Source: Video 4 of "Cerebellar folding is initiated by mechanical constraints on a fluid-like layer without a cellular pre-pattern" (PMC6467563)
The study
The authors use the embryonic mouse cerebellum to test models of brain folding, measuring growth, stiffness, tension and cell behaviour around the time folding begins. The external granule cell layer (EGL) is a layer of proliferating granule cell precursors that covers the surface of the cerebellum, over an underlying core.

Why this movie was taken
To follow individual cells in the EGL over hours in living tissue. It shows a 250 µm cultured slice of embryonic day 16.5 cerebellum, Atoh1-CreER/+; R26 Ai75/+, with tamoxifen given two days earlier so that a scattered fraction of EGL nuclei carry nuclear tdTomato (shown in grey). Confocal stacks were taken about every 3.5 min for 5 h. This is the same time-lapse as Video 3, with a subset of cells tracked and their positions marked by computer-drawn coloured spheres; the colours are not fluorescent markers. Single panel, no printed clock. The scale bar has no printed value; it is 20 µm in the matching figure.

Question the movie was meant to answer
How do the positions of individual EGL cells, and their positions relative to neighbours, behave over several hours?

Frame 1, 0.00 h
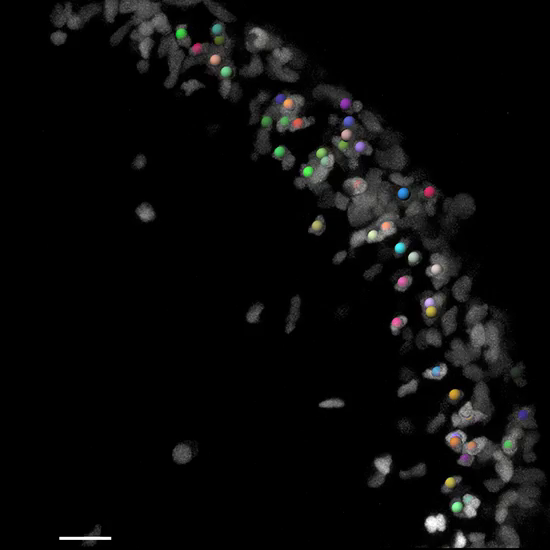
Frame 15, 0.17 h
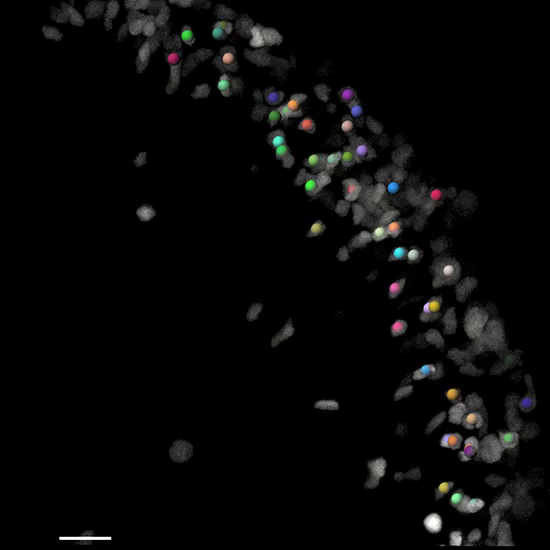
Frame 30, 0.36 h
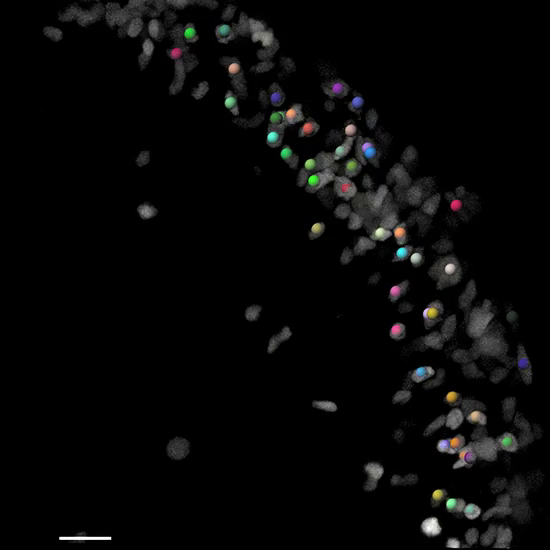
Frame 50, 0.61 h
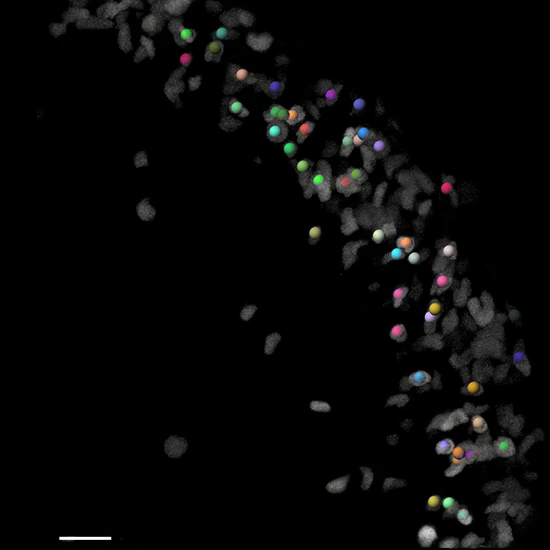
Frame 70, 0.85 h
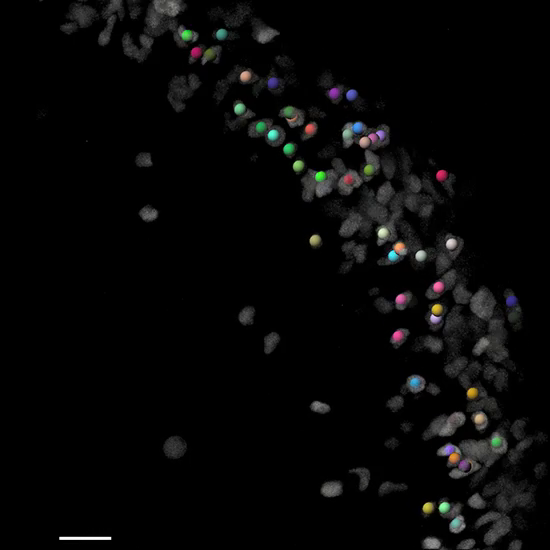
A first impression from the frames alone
A precursor sits almost still for over 2 h, then divides, and its daughters become mobile. Seen: the nucleus stays within roughly 4-5 µm of one place from 0.00 to 2.34 h and is mostly round, while neighbours travel 10-20 µm past it. Its label is faint and diffuse from about 2.1 to 2.34 h, two nuclei appear by 2.43 h, and one probable daughter lies about 20 µm away by 5.00 h. Inference: migration may be gated by the cell cycle, with a long pre-mitotic pause and release after division. That would help explain the uneven motility and imply that proliferation locally and temporarily stiffens a fluid layer. The notes name cell-cycle phase as a possible cause but do not connect this pause to this division. It rests on one cell; the other probable divider was watched for only about 0.4 h beforehand.

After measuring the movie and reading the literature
One precursor stays local, divides, one daughter leaves
One cerebellar precursor cell (1 of 1 followed for two hours) ended up where it began and then divided, but until it rounded up it jiggled about as fast as its neighbours, and only one of its two daughters went far, so the movie does not show that the cell cycle controls movement.

Granule cell precursors in the external granule layer both move and divide. The first reader proposed that one precursor sits still for two hours because mitosis is coming, and that division frees its daughters. Whether this is general cannot be tested here: two dividers can be followed, one of them for two hours. What can be tested mostly goes against it.

The division is real. In the sphere-free copy of the recording the nucleus becomes a larger, dim, round disc at frames 170-190 and is two pieces by 195-205. Brightness halves and recovers, as expected when the nuclear envelope opens and a nuclear label spreads.

The stillness is real only as net displacement. From frame 1 to 165 the cell's net displacement is below all 36 other tracks, but its path speed is average (15.9 against 16.4 µm/h; 16 of 36 slower) and its 30-minute displacement only slightly low (2.6 against 3.1 µm; 14 of 36 slower). In its last hour 30-minute displacement is in the slower third (12 of 43 slower). Clear slowing appears only in frames 165-190, as it rounds up: 9.8 µm/h, slower than all 14 depth-matched tracks. Similar confinement occurs in some 2.3-h window of 18 of 44 other tracks.

"The daughters become mobile" is half true: 1 of 2. The crimson daughter travels 21.6 µm; the orange sister ends 4.7 µm away and is faster than only 6 of 31 non-daughter tracks.

A second tracked precursor divides at about frame 62-72. In the 0.42 h before rounding it moved 5.6 µm against a median of 3.9, so no pause (0 of 1), though the window is short. Its daughters are mobile; the pink one is the fastest of 41 tracks in frames 75-175. That counts against my reading: three of four daughters are above the median, and the first cell's late/early ratio is 2nd of 26. Mobility after division therefore stays open. A third division could not be traced back, and a cyan round cell that moved and vanished is not counted.

Figure 5, the live-imaging Methods and the reporting form contain no analysis of division. The nearest papers already report that mouse precursors in explants move about 25 µm/h before cytokinesis, and that chick precursors move between divisions, round up minutes before dividing and send daughters apart.

Seen: one confined cell, one division, one unequal pair. Untested: cause, G2, motion in depth and any stiffening of the layer.

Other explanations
(1) Long pre-mitotic pause, release after division (first reader). For: net displacement below all 36 others before mitosis; 3 of 4 daughter tracks above the median (24/31, 25/41, 41/41; orange only 6/31). Against: average speed to frame 165; second mother not slow (0 of 1); control mouse precursors move about 25 µm/h before cytokinesis in explants (PMC8211449). About 10%.
(2) Local confinement or crowding by the dense patch. For: tracks 20, 22, 23, about 20-30 µm away, also confined. Against: tracks 12 and 16, about 16-17 µm away, move 15-19 µm; depth does not predict net displacement (rho -0.03, n = 38). May contribute, about 25%, not exclusive of chance.
(3) Mobility that follows division without any pause before it. For: 3 of 4 daughter tracks. Against: orange sister; only two mothers, and the mother's baseline in the second is 0.42 h. Open, about 15%, not exclusive.
(4) Track error. Below 5% at the division; about 10% for the crimson daughter's late path.
(5) Motion in depth hidden by projection: cannot be excluded.
(6) Bleaching or focus loss: rejected, brightness recovers.

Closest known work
Nearest, opened in passages: PMC8211449, mouse granule-cell explants; control multipolar precursors tracked before division, 25.41 µm/h and 196 µm cumulative before cytokinesis, daughters become bipolar about 7.8 h later and start tangential migration. Same: movement of this cell type before and after division. Differs: postnatal explants; mean values do not exclude single confined cells.
PMC6811643 (opened in passages): chick EGL slices; precursors highly motile between divisions, about 10 µm of migration before division in the example, rounding minutes before division (16 of 16), daughters of most dividing cells moving apart. Same: rounding, division and departure in an intact EGL. Differs: chick, morphology, no pause statistic.
PMC2780296 (abstract only): adult subventricular-zone progenitors sessile, neuroblasts motile.
Left as new: only the same sequence in one E16.5 mouse slice, with one unequal sister pair.

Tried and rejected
Cyan large round cell (track 38): moved about 23 µm in frames 15-225 while round, dimmed at frame 227 and vanished. No daughters seen; division, lysis or leaving the stack cannot be told apart, so not counted. Round-disc detector: recovered the target (frames 155-185) and an unmarked division near (500,515) px, disc at frames 130-155, two pieces by about 160-165, untraceable before about frame 97; it missed the crowded second divider, so divisions are undercounted. Other new spheres: no further clear division among those inspected; several are colour-linking artefacts, occlusions or late labels. Depth as explanation: no correlation. Lavender daughter's track is joined from several pieces (14, 49, 52), so its late path is less certain.

